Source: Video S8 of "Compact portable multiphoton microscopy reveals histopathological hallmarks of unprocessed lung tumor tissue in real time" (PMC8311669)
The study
The authors image fresh, unfixed, unstained human lung pieces, taken after lobectomy from tumours and from areas distant from them, and compare the images with standard stained histology of the same samples.

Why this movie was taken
It is an example of the microscope's fast "inspection" mode, used to survey a sample and look for regions of interest. The sample is excised tissue from a patient with typical carcinoid. Nothing is labelled. Green is third harmonic generation (arises at interfaces and inhomogeneities, such as cell and nuclear membranes and lipid bodies); red is second harmonic generation (collagen fibres); blue is two-photon autofluorescence (elastin fibres and other autofluorescent material). Single panel, 1070 nm excitation, about 5 mW. About 1 s per image, 16 frames, clock 0 to 15 s; scale bar 100 µm. The viewed position is changed during recording, so differences between frames need not mean that the tissue itself changes.

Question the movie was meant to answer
What tissue architecture and cellular features can be recognised at this imaging speed, and do they differ between places in the sample?

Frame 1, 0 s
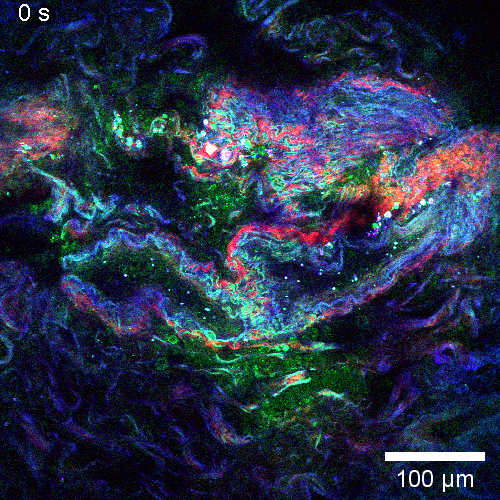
This excised human lung is held together by its extracellular matrix: collagen resists overstretching, while elastin lets airways, vessels and alveolar walls recoil after each breath or pulse. Cut from the body, the tissue is neither ventilated nor perfused, so its walls lie slack. Typical carcinoid is a tumour of neuroendocrine cells, known from histology to grow as nests or cords in a vascular stroma. The survey asks whether such cells and their matrix can be told apart at about one image per second, without stain.

Here the tissue is mostly fibrous. Wavy elastin sheets, giving both autofluorescence and third harmonic, line elongated dark spaces, with second-harmonic collagen running mainly along their outer side. That layering and crimping suggest a collapsed vessel or small airway, though a folded alveolar wall is possible. Above them, elastin and collagen interweave into a dense plate, while the surrounding tissue holds only loose, curled fibres.

Cells are sparser: below the lined spaces, granular third-harmonic patches contain a few rings roughly 10 µm across, probably cell outlines. Clusters of bright bodies that signal in several channels may be lipid- or pigment-laden macrophages. No clear tumour nest is recognisable yet.

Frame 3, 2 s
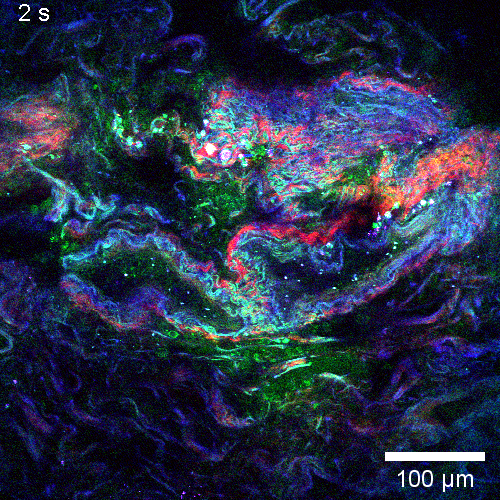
The tissue itself shows no response over these two seconds. The crimped elastin walls, their outer collagen and the dense plate above keep the same folds, as expected of an unloaded matrix with no breath or pulse to stretch it. The small bright specks in the dark spaces also hold their places against the walls, so nothing is visibly flowing there. They may be trapped debris or cell remnants.

Below the lined spaces, the cell-bearing zone looks flattened and its fibres sit about 15 µm closer to the wall, while everything above is unchanged. This is most likely the field starting to move partway through the scan, not contraction, so cell shape and spacing there cannot be read from this frame.

That zone still gives granular third harmonic between short elastin and collagen strands, which fits cells packed outside the wall. Whether they are tumour, smooth muscle or inflammatory cells remains open.

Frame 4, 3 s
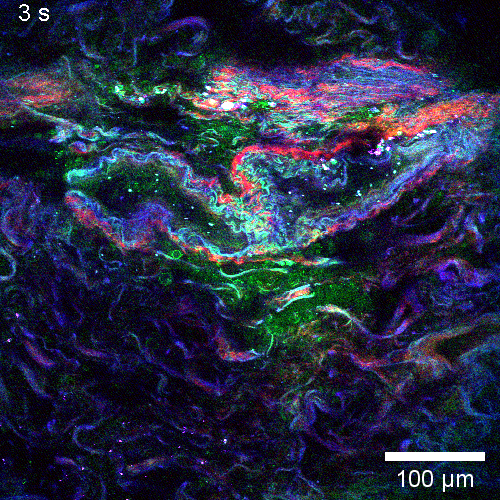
The tissue remains passive while the survey slides to a neighbouring part of the same matrix. The dense plate looks squeezed from about 150 to 90 µm, yet the lined spaces below it keep their size and crimps, so this is stage motion early in the scan, not contraction. The zone beneath has regained its earlier spacing, which supports the previous reading of its flattening. Specks in the spaces keep their places against the wall, so there is still no flow.

Where the upper wall folds in, its collagen follows and its elastin meets the opposite wall. The two spaces are therefore probably one collapsed lumen, pinched by the fold.

Outside this wall, ring-like outlines about 10 µm across and fine granular third harmonic again suggest cells among the fibres, though their type is unresolved. Beyond them, the newly exposed tissue is loose stroma: curled elastin and short collagen bundles, with few recognisable cells and no clear tumour nest.

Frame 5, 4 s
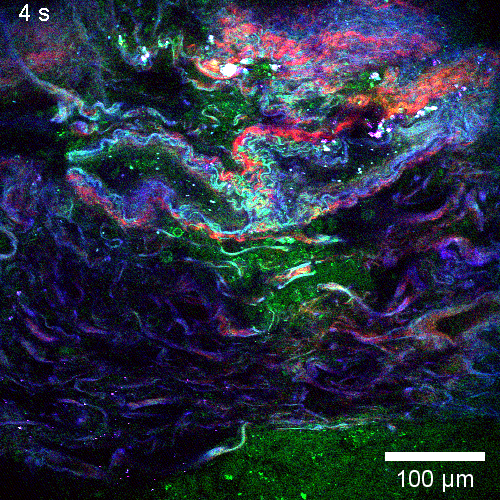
The survey has probably reached its first candidate tumour nest. Beyond the loose stroma, a broad area opens in which fine, granular third harmonic fills the tissue with almost no collagen or elastin inside. That is what closely packed cells would give, with membranes and small lipid bodies as sources, and in histology carcinoid cells form such nests bordered by stroma. The texture is not specific, though: in the study's own depth scan of non-tumour bronchus, a similar fine-grained field lies beside fibrous tissue. Individual cells are not resolved, so normal bronchial epithelium, another cell mass or a lumen filled with secretion remains possible.

Thin elastin and collagen strands run along its sharp edge, as a stromal boundary would. Their flattened look is not evidence of a growing mass pressing on them: the stroma just above has lost about a third of its height since the last frame, so the field was moving during this part of the scan.

The collapsed lumen keeps its fold, and the ring-like cell outline outside it moves together with the wall. The plate has regained roughly half of the thickness it had lost, to about 125 µm, which supports reading its earlier squeeze as motion.

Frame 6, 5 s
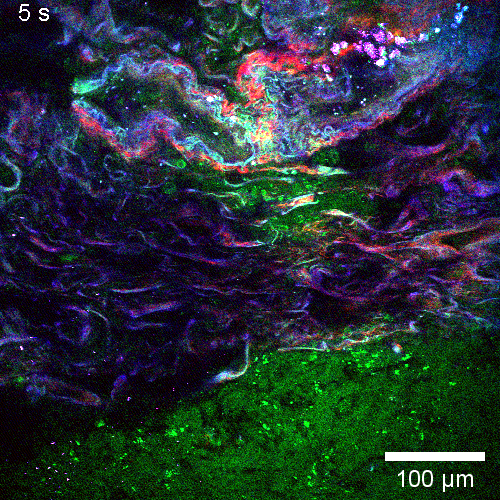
The candidate nest now looks like a large, cell-rich compartment: as the field slides about 70 µm further, fine third-harmonic granularity extends over most of the newly exposed tissue, about 150 µm deep, with very little collagen or elastin inside. Brighter grains a few micrometres across, perhaps lipid bodies or other dense inclusions, are scattered through it and gather near the stromal edge. Faint dark mottling may reflect cell bodies or nuclei, but no outline is clear enough to identify carcinoid cells.

Thin elastin and collagen strands border it, unlike the thick, crimped wall of the collapsed lumen. This favours a nest against stroma over a secretion-filled vessel or airway, without excluding other cell masses.

The stroma between wall and nest is still about as narrow as before; its middle is flatter while its lower part reopens, so the stage is probably still moving and stromal width cannot be trusted. Above the lumen, a cluster of rounded, strongly autofluorescent bodies, each under about 10 µm, appears along the collagen where a second ago there were only a few specks and a dark gap. The wall's fold is unchanged, so cells have not migrated in; the optical section has probably slipped to a slightly different depth. The bodies could be the contents of laden macrophages.

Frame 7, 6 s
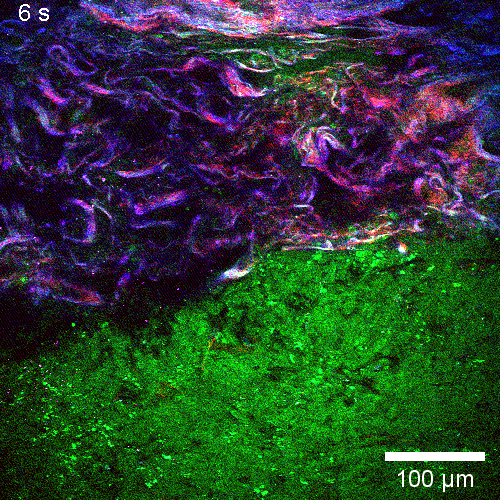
The candidate nest proves to be the dominant tissue here: a further slide of about 100 µm exposes fine third-harmonic granularity to a depth of at least 250 µm, still with little matrix. Its texture is now uneven, with small dark gaps and curved clefts between granular patches, and a few thin collagen strands enter it. These could be delicate septa or capillary walls among groups of carcinoid cells, which favours a solid cell mass over a secretion-filled lumen. Cell outlines remain unresolved, so this is not proof. The same patch of nest looks nearly half as bright again in third harmonic, which probably reflects display scaling and its move toward the better-imaged centre, not a change in its cells.

The stroma regains height, with its upper part reopening from about 105 to 160 µm above the unchanged nest border, confirming that its earlier narrowing was motion. It is a loose mesh of short, curled collagen and elastin with wide, signal-poor spaces, densest along part of the nest edge. The lumen wall, now flattened as it leaves the field, is likewise distorted by motion.

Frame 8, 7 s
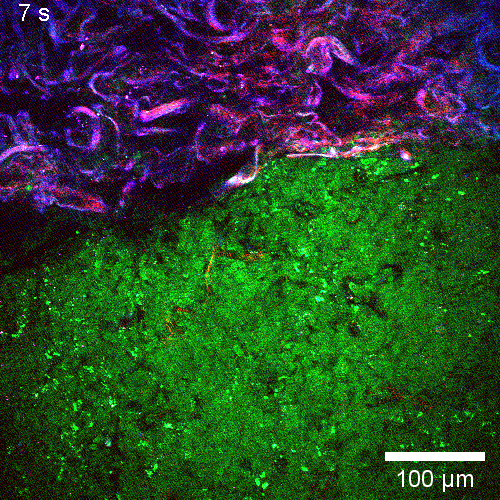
The candidate nest is larger and looser than the last frame suggested. Its cell-rich tissue now reaches about 340 µm from the stroma, but little of it is new: grains that were crowded together deep in the nest have spread apart, while the border and stroma kept their shape. The crowding came from the stage moving late in the previous scan, not from denser cells there.

The thin collagen inside the nest now sharpens into a branching strand with arms around 50 µm long, followed by short pieces deeper in. This strengthens the reading of delicate septa or capillary walls supporting a solid cell mass. Granular patches about 10 µm across, separated by dark gaps, suggest individual cells or small groups, though no nucleus is clear.

The nest touches collagen and elastin along one stretch, but elsewhere a signal-poor cleft separates them. It could be fluid, tissue parted by cutting, or a surface dipping out of focus.

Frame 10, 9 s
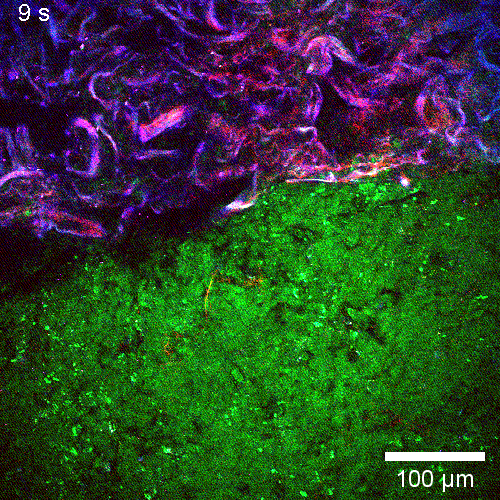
The nest and stroma stay mechanically quiet: no cell or fibre visibly moves for the first second. Then the whole nest and its border shift about 25 µm back toward the side the survey came from, while the stroma farthest from the nest stays put. The curled fibres between them lengthen and a thick fibre broadens. Tissue pulled by a swelling or retracting nest would deform inside as well, but its grains, dark gaps and branching strand keep their spacing. The stage probably reversed partway through this scan, so the stretching is not a tissue response.

Because the dark gaps keep their shape and neighbours across all three scans, they are real features of the cell mass, perhaps clefts or small vessels, rather than noise. The cleft beside the stroma also keeps its width, so the nest is not detaching. One collagen arm stays sharp while nearby pieces fade, perhaps because thin septa lie near the edge of the focal plane. Cell type remains unresolved.

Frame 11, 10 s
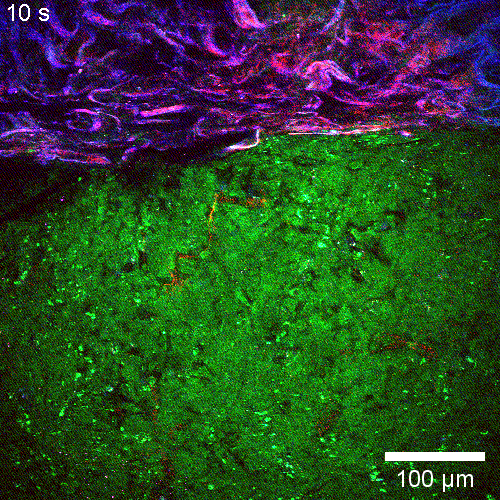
The candidate nest increasingly looks like a cell mass carried on a sparse internal framework. The faded collagen inside it returns with its arms almost joined, making a stepwise track about 100 µm long, and more thin collagen strands appear deeper. That fits fine septa or capillary walls among carcinoid cells, and the fading and return fits septa near the edge of the focal plane, though nothing shows blood flow. The survey has moved on again, exposing a strip of nest about 80 µm deep as scanned, so the nest now reaches at least 390 µm from the stroma. The deepest grains look flattened along the tissue's direction of travel, so its true extent is probably larger. Scattered grains a few micrometres across, perhaps lipid bodies, persist there. No nucleus is clear.

The stroma is not contracting. A looped fibre drops from about 55 to 22 µm in height while nearly keeping its width, so the stage moved during the scan. Fibres farther away sit about 25 µm back, confirming the earlier reversal.

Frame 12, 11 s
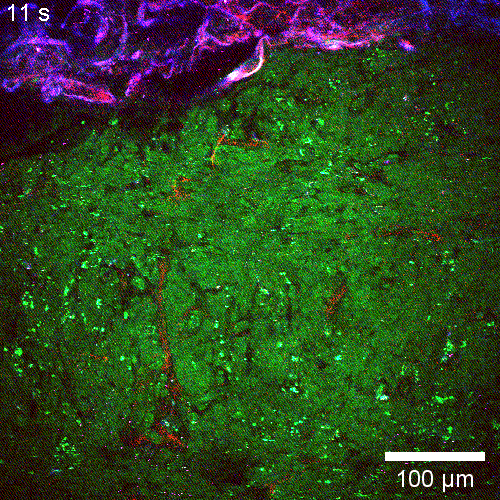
The cell mass now shows clearer support: a collagen strand about 175 µm long runs deep into it and forks at its far end. Much of its course was already in view a second ago, but only as a faint trace in tissue squeezed by stage motion; the same grains, then spread over about 90 µm, now span about 140 µm. Only the forked end lies in newly exposed tissue, roughly 80 µm deep. Alongside the strand, dark clefts partly enclose granular patches 30–40 µm across. This fits groups of carcinoid cells separated by fibrovascular septa, and argues further against lumen secretion. Still, no vessel lumen or clear nucleus is visible, and the cell type remains unproven. The mass now extends roughly half a millimetre from the stroma. Bright grains cluster unevenly, probably lipid or other dense inclusions.

The tissue itself remains passive. Nearer the border, the stepwise collagen track shortens from about 90 to 60 µm and nearby grains flatten while the deeper tissue opens out; such opposite distortions in one scan fit uneven stage motion, not a contracting mass. Beside the border, a hooked strand regains height and the cleft reopens as the 10 s distortion is relieved; the nest is not detaching.

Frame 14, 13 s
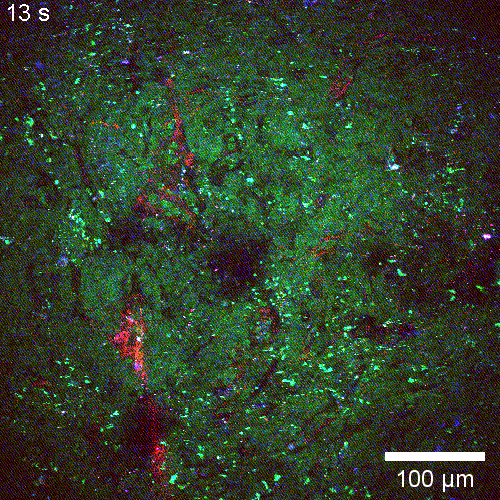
The cell mass is not uniform: deeper in, its thin septa give way to thicker supporting collagen and wider gaps. The survey has moved about 220 µm further and the stroma has left view, yet granular third harmonic still fills most of the field, so the mass reaches roughly 750 µm or more from its border. A collagen bundle enters at 12 s as two strands around an open gap roughly 10 µm wide; at 13 s the gap is narrower and autofluorescent and bright bodies stand out along it, probably because the optical section slipped slightly. The bundle, drawn about 80 µm long, continues past a dark space as a track nearly 200 µm long. This suggests a fibrovascular septum, as histology describes in carcinoid (PMC3712715), though no vessel wall or flow is visible.

Nearby, a signal-poor space about 60 µm wide could be a vessel, a fluid-filled gap or tissue lost in cutting. Rounded granular patches beside the forked strand persist, supporting cell groups; no nucleus is clear. Bright grains, perhaps lipid, are unevenly clustered.

The forked strand's shortening is stage motion. Third harmonic from the same tissue is nearly unchanged, so there is no sign of cell loss; the mass looks different mainly because its autofluorescence is shown about twice as bright now that the elastin-rich stroma no longer sets the display scale.

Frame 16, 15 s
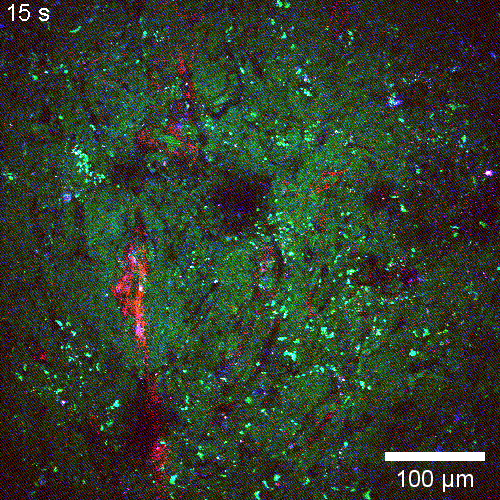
The cell mass is passive and now displays its true proportions: granular groups, probably packed cells, separated by collagen and clefts. Between 14 and 15 s nothing shifts, and even the fine granularity repeats from scan to scan, so it is real tissue structure and neither cell movement nor flow is detectable. The change came a second earlier, when the upper tissue moved about 65 µm while the deepest part stayed put, relieving a squeeze from stage motion in the 13 s scan.

The collagen bundle is therefore about 120 µm long, not 80, and its track about 250 µm, not 200. Its two strands still flank a narrow gap, with autofluorescent and bright bodies along them, which supports the fibrovascular septum reading, though no vessel wall is proven. Long clefts, one edged by collagen, and an arc of bright grains, perhaps lipid, border granular patches roughly 50–100 µm across. Near the forked strand, a few bright-rimmed rings about 10 µm across recur in both still scans and may be cell outlines.

This nested pattern, unlike the crimped elastin walls and loose stroma seen first, fits carcinoid. Without clear nuclei, histology must settle cell type.

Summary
This excised lung tissue has a passive structural framework. Elastin supplies recoil, collagen limits stretch, and cells occupy the spaces between. With no ventilation or perfusion, the tissue showed no detectable contraction, cell movement or flow. The changes over time came from moving the field, which also stretched or squeezed the tissue's appearance within single scans, and probably from small slips in depth (5, 13 s). Brightness is rescaled frame by frame, so it cannot be read as tissue change.

From 0 to 3 s, crimped elastin with mainly outer collagen enclosed a folded, probably collapsed vessel or airway, beside a dense matrix plate and loose stroma. At 4 s the survey met a sharp border with fine, granular third-harmonic tissue containing little matrix. By 7 s this probable cell mass dominated the field, with thin collagen strands and dark clefts inside. From 10 to 11 s, longer collagen tracks appeared deeper, and the mass reached roughly half a millimetre from the stroma. From 13 to 15 s, when it reached about 0.8 mm, collagen, clefts and gaps outlined granular groups. This fits carcinoid nests with delicate vascular stroma between them, as histology describes (PMC3712715), but the images alone do not prove it.

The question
The movie answers this partly: clearly for architecture, weakly for cells. At about one image per second, elastin and collagen layers, wall folds, loose fibres and the stromal border are recognisable (0, 4 s), as are thin collagen tracks (7, 10 s) and a nested pattern (15 s). Places differ strongly: fibrous tissue with a collapsed lumen gives way to a cell-rich mass with sparse collagen and almost no fibrous elastin. Cellular detail is limited to occasional rings about 10 µm across near the lumen (0, 4 s) and a few inside the mass (14–15 s), granular patches and bright grains. Nuclei and cell type are not clear. Speed is not the only limit: the study's equally fast adenocarcinoma movie shows rounded single cells.

No tumour-free place is identified here, but the study's other movies offer a comparison. Non-tumour peripheral lung shows fibrous walls and open spaces, with no such broad granular mass in the frames checked. The depth scan of non-tumour bronchus does contain a similar fine-grained field with a sharp edge. The granularity alone is therefore not tumour-specific; the internal septa and grouping carry more weight.

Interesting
1. The border is sharp but uneven: sparse fibres edge part of the mass, while a signal-poor cleft separates it elsewhere (7, 10 s). The tumour may lack a continuous collagen capsule, or cutting may have parted the tissue. The pattern is clear, its cause uncertain. Serial sections with collagen and elastin stains, plus depth stacks, could test this.

2. Bright grains are unevenly clustered, and most of the brightest show both third harmonic and autofluorescence (15 s). Their autofluorescence seems to rise from 11 to 12 s only because the stroma left the field and the display rescaled. Similar grains lie in the study's non-tumour bronchus, so they need not mark tumour. They could be lipid, lipofuscin or laden macrophages; single neurosecretory granules are too small to explain grains of this size. Confidence in their identity is low. Lipid dyes, emission spectra and CD68 staining of the same region would help.

3. A collagen bundle splits around a narrow gap with autofluorescent bodies along it (12–15 s) and continues deeper as a track. It may be a fibrovascular septum, with the bodies being blood cells or macrophages. Confidence is moderate for a septum, low for a vessel. CD31 staining and a depth stack could decide, with synaptophysin or chromogranin A identifying the neighbouring cells.

